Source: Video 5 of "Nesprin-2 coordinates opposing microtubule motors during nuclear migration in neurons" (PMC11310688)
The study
The authors ask how Nesprin-2, a nuclear membrane protein, works with the microtubule motors dynein and kinesin-1 to move the nucleus in migrating mouse cerebellar granule cells. They also test Nesprin-2 fragments on a substitute cargo, peroxisomes, in cell lines.

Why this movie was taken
It tests two mutants of the fragment SR48 (lacking the KASH domain) in COS7 cells. Peroxisomes carry PEX-GFP-FKBP; the fragment carries FRB; adding rapalog at 0 min joins the two. Top panel: SR48-LEAA, mutated in the LEWD motif, a known kinesin-1-binding site. Bottom panel: SR48-AAVV (5A-AAVV), mutated in putative Spindly and CC1-box motifs, candidate sites for binding the dynein complex. GFP (peroxisomes) is shown in black on white; the blue line is the cell contour. Frames are 30 s apart for 1 h, with the time printed in each panel. Spinning-disk confocal; scale bars 10 µm.

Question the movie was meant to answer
After rapalog, does the peroxisome distribution change in each mutant, and if so how, in which direction and how fast?

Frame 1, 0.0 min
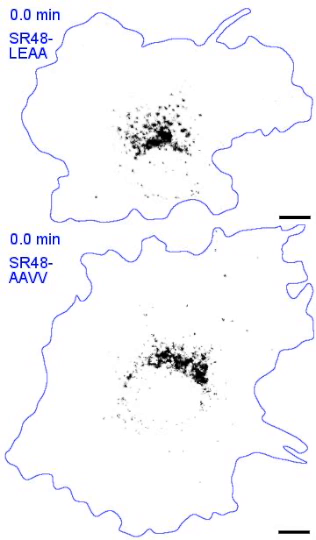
Each COS7 cell is using its peroxisomes as a stand-in cargo for the nucleus. Microtubules in such cells usually run with minus ends near a centrosome beside the nucleus and plus ends toward the periphery, so dynein carries cargo inward and kinesin-1 mostly outward. Peroxisomes normally move little, with only occasional motor-driven runs, which makes them a sensitive readout of newly recruited motors. Rapalog bridges FKBP on the peroxisomes to FRB on SR48; without its KASH domain, the fragment is not anchored to the nuclear envelope. If LEWD recruits kinesin-1, SR48-LEAA should lose outward drive, while SR48-AAVV should keep it if the mutated motifs serve only dynein.

At rapalog addition, both cells hold most of their peroxisomes in a dense juxtanuclear cluster. In the AAVV cell they form a crescent capping one side of the nucleus, which appears as an oval almost free of GFP; in the LEAA cell, a compact core is surrounded by looser single peroxisomes. Only a few lie far out in the AAVV cell, and the LEAA periphery is nearly empty. The clusters probably sit near the centrosome, though no microtubule marker confirms this. From this start, outward transport would be obvious, whereas inward pulling could show only as further compaction.

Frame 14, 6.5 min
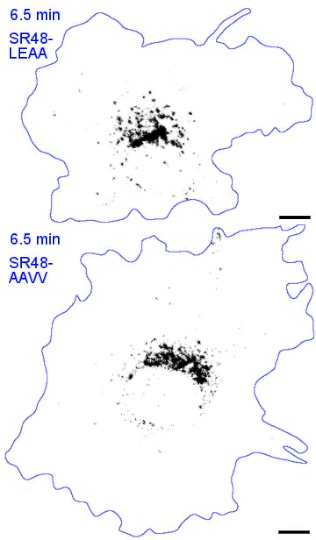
In the AAVV cell, a small minority of peroxisomes gathers far out, but the population has not shifted. One or two already lie by a small bump of the cell edge at 0 min; from about 1.5-3 min more collect there, roughly 35-40 µm from the juxtanuclear crescent, and by 6.5 min several sit in it or strung out just inward. Their number beyond 25 µm from the crescent rises only from about 9 to about 16. Recruited kinesin-1 could bring them through intact LEWD, but native runs along a shared bundle of tracks could too; in other cells kinesin-1 prefers stable, modified microtubules. A run this long could take about a minute at typical kinesin-1 speeds, so 30 s frames miss most journeys. The crescent stays in place, perhaps because few peroxisomes yet carry enough motors: in other COS7 work, moving a peroxisome out of the perinuclear region takes 2-15 pN (PMC6533058).

In the LEAA cell most peroxisomes stay beside the nucleus. A few appear farther out from about 3 min without accumulating at the edge, consistent with occasional native motor runs. The core looks slightly denser, too little to establish inward pulling.

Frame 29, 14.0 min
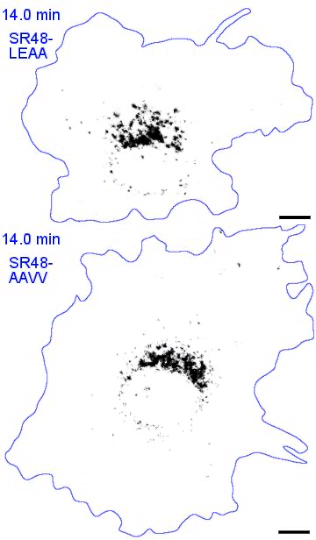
Outward transport in the AAVV cell does not build on its early start. The gathering at the edge bump is fullest at about 8-9 min and thins from 9.5 min; after a brief return at 12 min, one or two small spots are left at 13-14 min, one at the tip. Residual dynein may have carried some back, or they may have lost their tracks or left the focal plane; 30 s frames cannot separate these. Other single peroxisomes lie out near that side of the cell, so occasional long runs continue, but the number far out does not grow and the juxtanuclear crescent has barely changed. Any kinesin-1 drive is still too weak or too rare to disperse the population.

The LEAA cell shows neither an outward shift nor inward gathering. Its core holds beside the nucleus, and the few peroxisomes on the far side trace the nuclear rim a little more clearly. The cluster as a whole has loosened slightly rather than tightened since rapalog: stragglers around it are at least as many as at the start. That is the opposite of what newly recruited dynein would be expected to do.

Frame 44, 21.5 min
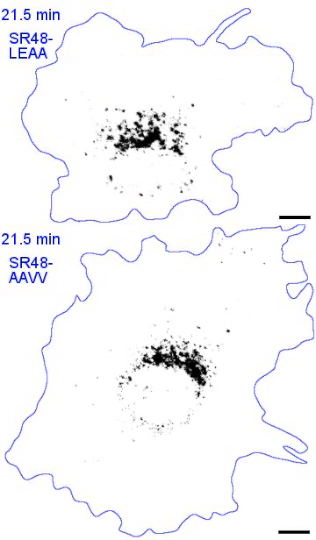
In the AAVV cell, a small pool of outlying peroxisomes keeps visiting the same edge site without building up there. Peroxisomes sit at the bump in most frames until 20.5 min, with others just inside it. By 21-21.5 min the tip is all but empty and several lie scattered a few micrometres inward. The accumulation there is therefore recurrent rather than a single event. Repeated arrival at one place supports a persistent track bundle, while the losses suggest peroxisomes detach, are carried back by residual dynein or leave focus. The crescent barely changes and the number far out is no larger than at 6 min, so outward drive, whether native or from SR48-recruited kinesin-1, still moves only a few. Either too little motor is recruited or active, or something holds the rest near the nucleus.

In the LEAA cell, the core stays beside the nucleus and single peroxisomes come and go around it, some slightly farther out at 21.5 min. The cluster lengthens a little along the nucleus instead of tightening, so nothing here points to net inward pulling. Loss of LEWD still fits the absence of sustained outward transport.

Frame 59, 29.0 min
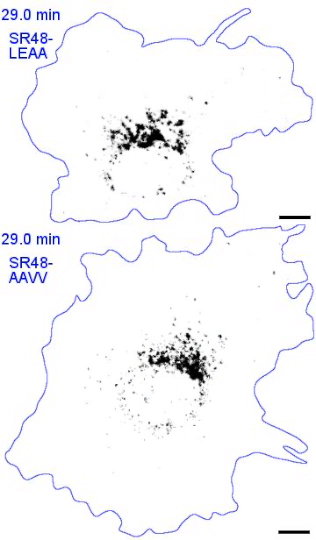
In the AAVV cell, the juxtanuclear crescent is beginning to loosen on its outward side, the first hint that motor drive reaches beyond a few peroxisomes. From about 25 min its outer margin frays, and by 29 min more single peroxisomes lie several micrometres out, mostly toward the side of the earlier long runs. The opposite arm thins while the dense part holds against the nucleus. Gradually recruited kinesin-1, working through intact LEWD, probably pulls at this margin, though ordinary rearrangement or a focus shift could contribute. Long runs remain rare: the bump visited earlier is almost empty, while a single peroxisome near another stretch of that side at 28-29 min shows that tracks reach more than one edge. A much larger bright clump lies at the cell edge from 25.5 to 27 min, slides about 4-5 µm along it and is gone by 27.5 min. No cargo is seen approaching, so it may have drifted into focus and is weak evidence for transport.

In the LEAA cell, the core stays put, but peroxisomes along the nuclear rim become about twice as prominent between 21.5 and 29 min while the core's signal hardly changes. They may be settling on the nuclear surface or coming into focus. One to three faint outliers reach the far lobe from about 27.5 min, no more than occasional native runs would explain.

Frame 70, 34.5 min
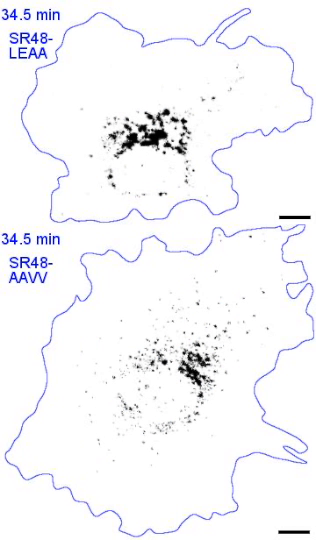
Outward transport in the AAVV cell now reaches the main peroxisome population. The crescent frays through 32 min and breaks up by 34.5 min: one arm is reduced to scattered peroxisomes, and the dense remainder beside the nucleus is smaller and gappy. Singles spread widely, most of them up to roughly 30 µm out on the side of the earlier runs, with a few near the edge. Others also move out past the opposite side of the nucleus. This gain of peroxisomes outside argues against simple fading or focus drift as the cause of my earlier "loosening". Kinesin-1 recruited through intact LEWD probably drives the spread. The half-hour lag far exceeds a single run, so perhaps motors must accumulate, escape autoinhibition or overcome tethering and residual dynein.

In the LEAA cell, the core stays beside the nucleus and looks slightly clumpier. From about 32 min a few peroxisomes line up toward the far lobe, probably on a shared track, so lacking LEWD does not abolish outward movement, but the population does not disperse.

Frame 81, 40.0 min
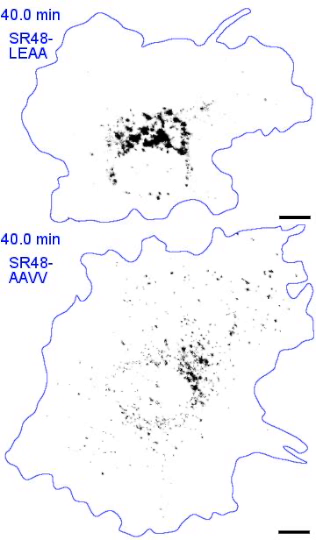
In the AAVV cell, outward drive keeps draining the juxtanuclear pool and now carries many peroxisomes toward the periphery. The dense remainder beside the nucleus shrinks steadily and is porous by 40 min, when nearly 40% of the peroxisome signal lies more than 15 µm from the starting cluster. From about 37 min singles collect near the edge on the favoured side, roughly 40 µm from that remainder, and stay more numerous there than in the earlier brief visits. By 40 min a short file lies along the way, probably on a shared track, and a sparse row extends past the opposite side of the nucleus. Spread in several directions fits plus-end transport on a radial array, probably by kinesin-1 through intact LEWD. The gradual loss suggests peroxisomes escape one by one.

In the LEAA cell, the core stays put as a set of coarse clumps, with fewer loose singles around it than before. The outliers in the far lobe become sparse, while a small group remains just beyond the core, so that outward excursion was not sustained. The cluster as a whole does not shrink, so local clustering explains the clumps better than transport inward would.

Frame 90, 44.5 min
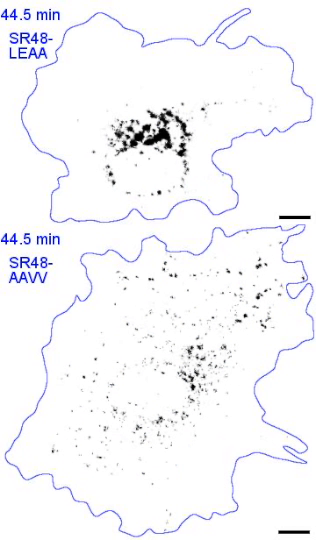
In the AAVV cell, outward transport now outpaces return, so peroxisomes stay in the periphery instead of making brief visits. On the favoured side they persist near the edge, about 40 µm from the juxtanuclear remainder, and by 44-44.5 min many sit there in small groups. From about 42 min others form a loose row several micrometres inside the neighbouring edge, perhaps where many tracks end. The remainder keeps a compact core until about 43 min, then opens into small clumps. Peroxisomes also spread beyond the opposite side of the nucleus, and a few lie near the far edge. This multidirectional spread strengthens the case for plus-end drive, probably by kinesin-1 through intact LEWD. Weakened dynein recruitment could help, but this cell alone cannot show that.

In the LEAA cell, the clumped core and nuclear-rim peroxisomes stay put. Faint singles still reach the far lobe, so outward runs recur, but the population neither disperses nor clearly tightens further.

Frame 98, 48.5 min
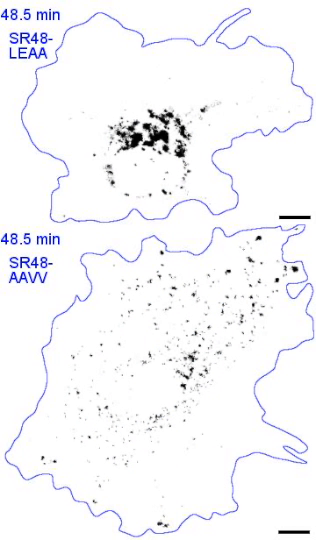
In the AAVV cell, outward transport now delivers peroxisomes to several separate edges, and they stay there. A small group appears at the edge beyond the nucleus, opposite the favoured side, at 45 min and persists to 48.5 min. Others gather toward a neighbouring corner from about 46.5 min, while compact clumps form in protrusions on the favoured side, roughly 45 µm from the juxtanuclear remainder. Collection at widely spaced tips is what plus-end drive on a radial array predicts, probably by kinesin-1 through intact LEWD; random spreading would not favour edges. Weak dynein-driven return may help retain them. The remainder shrinks to a small patch beside the nucleus, and many singles still lie between, so redistribution is unfinished.

In the LEAA cell, the clumped core and rim peroxisomes hold. A short file extends just beyond the core from about 47 min, probably on a shared track, but few peroxisomes lie in the far lobe. Occasional outward excursions still do not add up to dispersal, and the core does not clearly tighten.

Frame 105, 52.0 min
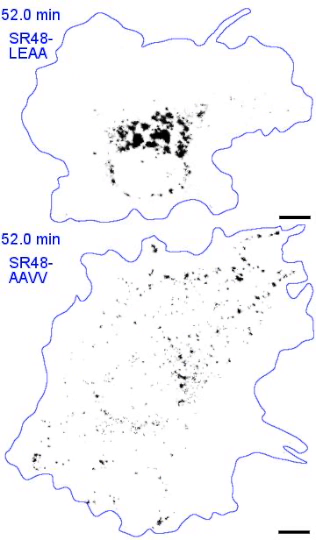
In the AAVV cell, outward transport keeps filling separate tips while peroxisomes near the edge still exchange. A few peroxisomes just below a neighbouring edge bump enter it from 49 min and form a small cluster there by 51.5-52 min, about 45 µm from the juxtanuclear remainder. A clump at the favoured side stretches into a file along the edge by 50 min, its front advancing only about 6 µm in 3.5 min. That is far slower than a free kinesin-1 run, so drag, short tracks or opposing motors probably limit these last micrometres. The clump in the adjacent protrusion breaks apart by 52 min, so retention is not absolute. Groups opposite, beyond the nucleus, persist. The remainder briefly looks compact at 50-51 min, then splits into small clumps, so little of the original pool is left.

In the LEAA cell, the clumped core and rim peroxisomes hold. The file just beyond the core shortens to a faint group by 52 min, and few singles reach the far lobe, so without LEWD outward excursions still do not accumulate.

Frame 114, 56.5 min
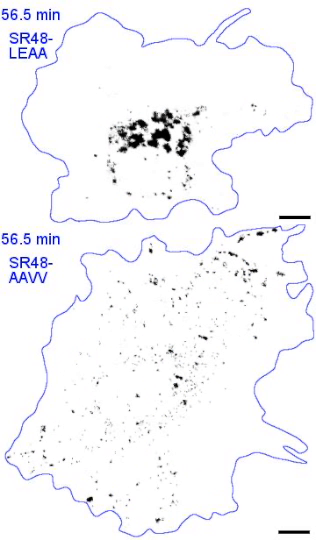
In the AAVV cell, outward transport is close to emptying the juxtanuclear pool, while the edge works as a dynamic sink rather than a final trap. The remainder stays a loose group until about 54 min, then thins to a few small clumps by 56-56.5 min. Its peroxisomes now reach most of the cell, including the area over the formerly clear nucleus. Peroxisomes condense into a compact clump at an edge bump beyond the nucleus by 53 min and stay there. At the nearby corner, the group loosens by 55 min, and singles reach the extreme tip. On the favoured side, the file along the edge thickens from 55 min as the row farther inside breaks up. This is what sustained plus-end drive, probably kinesin-1, would produce if peroxisomes still switch tracks or detach.

In the LEAA cell, the clumped core and rim peroxisomes hold. A few singles appear in the far lobe at 56.5 min, roughly 20 µm beyond the core, still without draining it.

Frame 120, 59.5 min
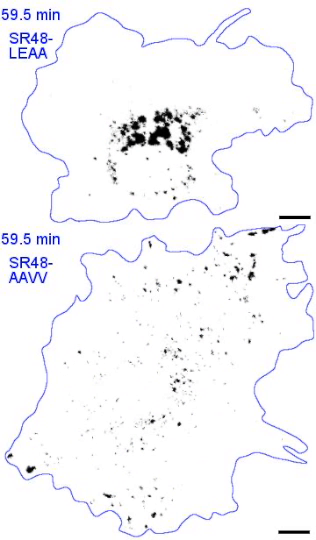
In the AAVV cell, outward drive has left the peroxisomes scattered and clustered at several edges, with continued exchange between them. The loose corner group condenses into a compact clump by 58-58.5 min, with another spot at the extreme tip. The clump at the neighbouring bump does not dissolve: from 57.5 min it leaves the edge almost whole and creeps alongside the margin, some 5-6 µm by 59.5 min, leaving only a few specks behind. A group can thus be pulled off an edge as one cargo, by whichever motors its members share. The favoured-side file shortens and packs near its leading end, as cargoes stalling near plus ends would. Only small scattered groups remain beside the nucleus.

In the LEAA cell, the clumped core and rim peroxisomes hold, and only faint singles remain in the far lobe.

Over the hour, SR48-AAVV moved peroxisomes outward after a lag of roughly half an hour, whereas SR48-LEAA produced neither dispersal nor clear inward gathering. This fits kinesin-1 recruitment through LEWD, with dynein return possibly weakened in AAVV. These are single cells without unmutated SR48 alongside, so dynein's part remains inferred.

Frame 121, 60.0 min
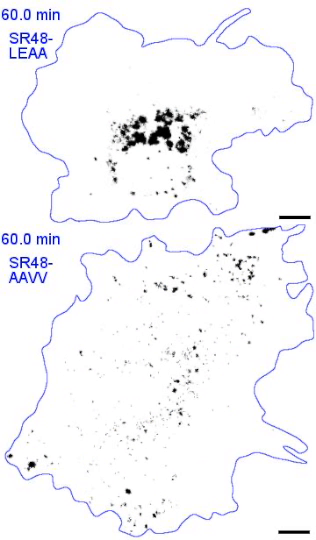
In the AAVV cell, peroxisomes keep exchanging to the last frame, so the outward redistribution is a moving balance rather than a finished state. The corner clump, the spot at the extreme tip and the packed file at the favoured edge all hold over these 30 s. Just inside that edge, small groups rearrange into a looser cluster. Near the opposite edge, the clump that had left its bump is elongated at 59.5 min and then replaced by a compact one about 7 µm farther on, roughly parallel to the margin. Nearly equal size and signal make it probably the same cargo, averaging about 0.24 µm/s, its longest step so far and fast enough for motor-driven movement, though 30 s sampling cannot prove identity. Beside the nucleus, only scattered small groups remain, and they reshuffle without regathering, so any residual dynein return is too weak to rebuild the pool.

In the LEAA cell, the clumped core, rim peroxisomes and faint far-lobe singles barely change. Its cluster ends the hour beside the nucleus, consistent with LEWD being needed for sustained outward drive.

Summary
Rapalog joins SR48 to peroxisomes, so their distribution reports the motors the fragment recruits. In COS7 cells, kinesin-1 normally carries cargo outward and dynein inward. The LEWD motif of Nesprin-2 is a known binding site for the kinesin-1 light chain (PMC13001094).

In the SR48-AAVV cell, only a few peroxisomes made recurrent visits to one edge in the first 25 min, with no net shift, while a dense crescent stayed beside the nucleus. The crescent frayed from about 25 min and broke up by 34.5 min. Peroxisomes then persisted near the favoured edge by 44.5 min and at several separated edges by 48.5 min. By 56.5 min few remained of the juxtanuclear pool, although clumps kept forming, breaking up and moving to 60 min. Kinesin-1 acting through intact LEWD probably drove this, with weakened dynein return perhaps helping.

In the SR48-LEAA cell, the cluster never left the nucleus. It coarsened gradually into larger clumps, peroxisomes on the nuclear rim became more prominent from about 22 min, and small outward excursions from about 28 min never drained it. Local gathering or adhesion could explain the clumping; motors and microtubules were not imaged.

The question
In the SR48-AAVV cell, yes: peroxisomes redistribute outward. The share of signal more than 15 µm from the starting cluster stays near 10% to 30 min, is about half at 42.5 min and exceeds 80% from 57.5 min. The bulk shift thus takes roughly 30-57 min, after the first fraying at 25 min; 30 s sampling does not resolve individual run speeds.

In the SR48-LEAA cell, there is no sustained outward shift: that share only rises from about 4% to 11%, mostly early and without emptying the core. There is no net inward shift either: the median distance from the cluster centre grows from about 5.5 to 8 µm. In the study's companion movie, a BicD2 cell halves that distance, from about 10 to 4.5 µm, within 10 min, so strong dynein recruitment would have shown here; a weak pull could still be missed.

The movie answers clearly for these two cells, but only partly for the mutants generally. In the companion movie, the unmutated SR48 cell also disperses outward, from about 20 min, but keeps a core and has about half its signal beyond 15 µm at 60 min. AAVV thus starts no sooner but ends more dispersed, and LEAA lacks the response. With one cell each, differing in size and starting cluster, dynein's role is not established.

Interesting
1. *Delayed dispersal in AAVV.* Unmutated SR48 also lags, whereas Kif5B in the companion movie has moved half its signal beyond 15 µm by about 10 min, so rapalog and tracks are unlikely to be limiting. Slow loading or activation of endogenous kinesin-1 may be, since 2-15 pN is needed to free a COS7 peroxisome from the perinuclear region (PMC6533058). The lag is clear; its cause is a guess. Image tagged SR48 and kinesin light chain on peroxisomes together, and test whether extra kinesin-1 shortens the lag.

2. *Coarsening without dispersal in LEAA.* Peroxisomes may stick together through SR48 or be gathered locally by dynein, but the cluster as a whole does not contract. I am confident of the clumping, not of the mechanism; the displayed GFP signal also rises by about half, which may exaggerate clump size. Compare FRB alone, dynein inhibition and nocodazole, and resolve contacts by electron microscopy.

3. *Unstable clusters at selected edges in AAVV.* Some clumps persist, others break up, and one leaves its edge almost whole and travels about 12 µm beside the margin between 57.5 and 60 min. Plus-end delivery may therefore be balanced by detachment, track turnover or residual dynein. Turnover is fairly certain, though focus loss and missed journeys remain possible. Image microtubules and EB1 with photoactivated peroxisomes at 1 s intervals or faster, in z-stacks, with and without dynein inhibition.

